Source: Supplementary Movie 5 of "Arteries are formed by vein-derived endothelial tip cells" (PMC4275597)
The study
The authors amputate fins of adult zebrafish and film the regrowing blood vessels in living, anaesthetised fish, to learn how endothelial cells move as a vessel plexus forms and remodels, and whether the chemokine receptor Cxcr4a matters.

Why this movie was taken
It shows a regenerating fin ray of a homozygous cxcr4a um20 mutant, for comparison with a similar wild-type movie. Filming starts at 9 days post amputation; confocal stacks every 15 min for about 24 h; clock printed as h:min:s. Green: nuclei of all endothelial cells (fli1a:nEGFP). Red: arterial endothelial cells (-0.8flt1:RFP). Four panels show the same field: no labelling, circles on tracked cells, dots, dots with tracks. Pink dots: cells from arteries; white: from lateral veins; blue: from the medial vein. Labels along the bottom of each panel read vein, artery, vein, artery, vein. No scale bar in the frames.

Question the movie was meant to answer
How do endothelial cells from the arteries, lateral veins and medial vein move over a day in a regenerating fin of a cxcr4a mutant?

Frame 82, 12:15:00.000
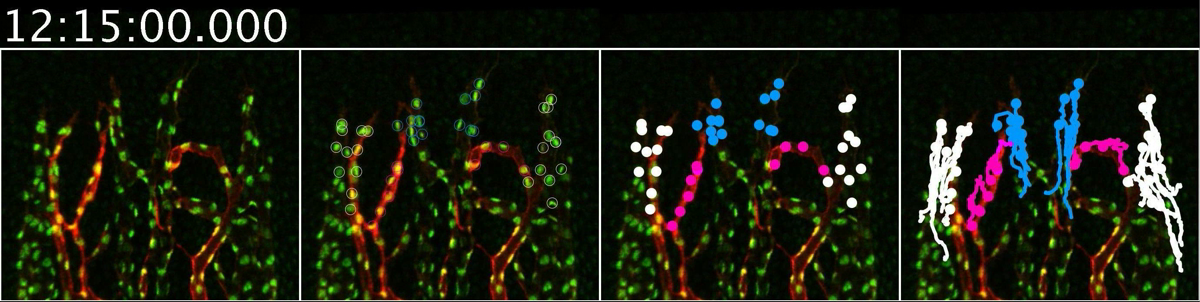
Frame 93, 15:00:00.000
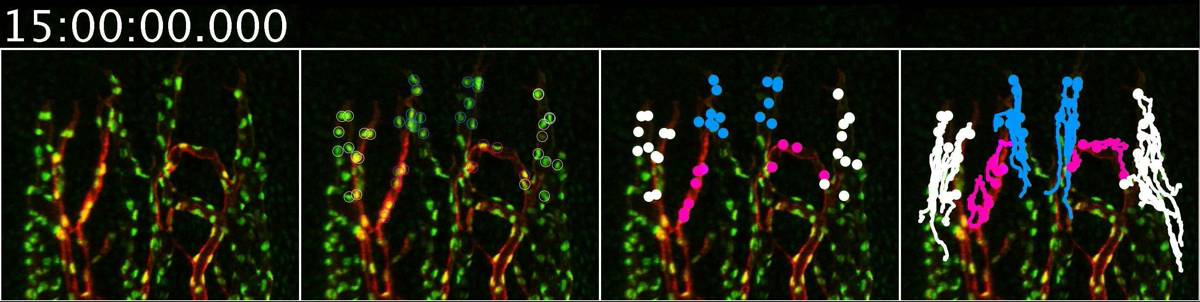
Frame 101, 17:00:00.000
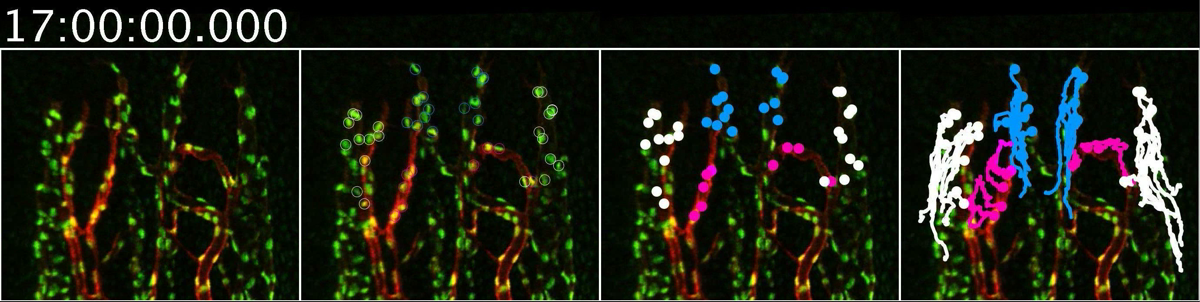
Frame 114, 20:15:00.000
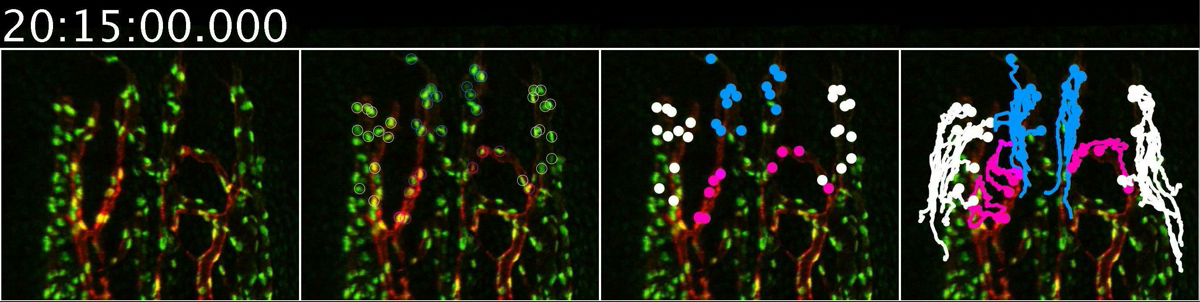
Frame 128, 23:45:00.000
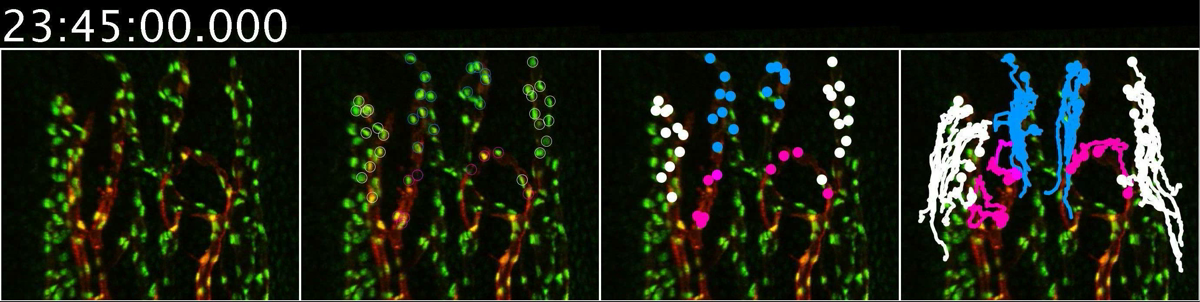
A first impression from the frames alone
One of two arteries regresses from its trunk outward while venous cells are still extending a sprout from the same loop. Seen: the flt1:RFP trunk below the branch point narrows by about 15:00 and is fragmented by 20:15. The limb above then turns ragged and granular by 23:45, while the outer limb and the other artery stay continuous. Few venous cells enter this limb. Inference: without venous cells arriving, this segment may lose flow or cell supply and be pruned. The order, trunk first and limb later, fits loss of perfusion better than global bleaching. Cause and generality are open, because this is one ray.

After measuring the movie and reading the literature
One of two parallel artery channels is pruned
In one regrowing fin ray of a cxcr4a mutant fish, one of two side-by-side channels of the same artery thins and breaks while its partner widens, which looks like ordinary vessel pruning; similar breaks occur in the other artery of the ray and in the one normal fish examined.

The first reader saw an artery trunk narrow and break in a cxcr4a mutant ray, and suggested it was starved because few venous cells arrived. The break is seen. The starvation idea is not supported. Flow, cell death and a membrane marker were not imaged, so the cause is untested.

At the start the left artery is a small ladder: two parallel channels share a lower node and a cross-bridge. When the two are measured apart, the inner one falls from a bright width of 8.4 px at 6-8 h to 2.2 px at 12-14 h and then to nothing, while the outer one grows from under 2 px to about 6 px. By eye the last thread breaks at about 19:15-19:45. Cruder early measures missed the growth of the outer channel; they did not separate it cleanly. Field red falls only about 10%, so bleaching cannot explain this. Thus, in one of one such pair, an artery loses one channel and keeps the other. The inner channel's links to the medial vein wither before or with it.

The event is not special to that artery. The second artery of the ray loses its medial limb, a thread by 7 h and broken by about 19:45. In the one wild-type movie examined, the base of one arterial side branch thins from 10 h and separates by about 16-17 h, though close to the frame edge. Medial-vein cells do occupy the upper limb of the first artery by the end.

In that limb, one of eight tracked arterial dots ends on an empty place: its nucleus fades from green 210 to 21. The ragged outline of the last frames is not row jitter. Cell death is possible, but focus, or poor health of the preparation after 20 h, is not excluded, and wild-type dots also often lie on dim places in an uncalibrated comparison.

Thinning and detachment of one branch while another takes over is known from the embryonic zebrafish eye, with flow diversion and cell death measured, by the same senior author. The source paper reports remodelling to one artery and static loss of central vessels. This ray appears in Fig. 5 and Supplementary Fig. 3, where the pruning is visible but unmarked.

I read this as ordinary competitive pruning of an arterial loop, about 80% likely. What is left as new is the setting only. Whether loss of Cxcr4a makes it more frequent cannot be told from one ray of each kind.

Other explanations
(a) Too few venous cells, owing to loss of cxcr4a, starves the segment (the reader's inference), about 6%. For: vein-derived tip cells fail to turn medially in mutants. Against: medial-vein cells do enter the upper limb; the pruned trunk lies below that limb; a similar break is seen in wild type.
(b) RFP loss with the tube intact, about 6%. For: RFP alone marks the wall. Against: calibre falls before the break, nuclei decline too.
(c) Focus shift or bleaching, about 4%. Against: the outer channel a few pixels away gains signal; global red falls about 10%. z movement not excluded for the single fading nucleus.
(d) Failing preparation after about 20 h: about 4% for the trunk, whose change starts some 10 h earlier; about 30% for the late ragged limb and lost nucleus. The wild-type last frame also dims. Row jitter is rejected for the ragged outline.

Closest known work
Nearest opened: PMC3795766 (passages; Kochhan et al. 2013, same senior author). In the zebrafish embryo eye a new connection diverts flow, the lumen collapses, the branch becomes partly a one-cell tube and detaches; 1-2 of 3-4 cells die and the rest join neighbours. Same: one branch thins and detaches while another takes over, nuclei lost. Left as new: only the setting, an arterial loop in the adult regenerating fin (cxcr4a mutant); flow and death were measured there, not here.
Abstract openings only: PMC4401640 (regression by polarized migration, flow-linked); PMC4401649 (subintestinal vein pruning by rearrangement and lumen collapse); PMC3419171 (flow-driven pruning in zebrafish midbrain, loops simplified); PMC8318303 (pruning of caudal vein with growing flow difference).
PMC10867005 (passages): Apela and plexus remodelling in regenerating fins; no live single-vessel pruning in the passages seen.
PMC4275597: the source; plexus-to-artery outcome only.

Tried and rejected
Bleaching and duplicate frames: rejected for the trunk. Row jitter as cause of the ragged limb: rejected after a positive control. Least-cost path in the right medial limb jumps to another vessel after about 16 h; later values discarded. Inner path also jumps in some late frames (frame 120), and a late rebound in the band measure may be nuclei or stub entering the box. Early outer-channel measures disagreed with a check and are reported. Venous cells avoiding the limb: rejected from the authors' dots. Fading of tracked nuclei as a mutant-specific sign: not supported.

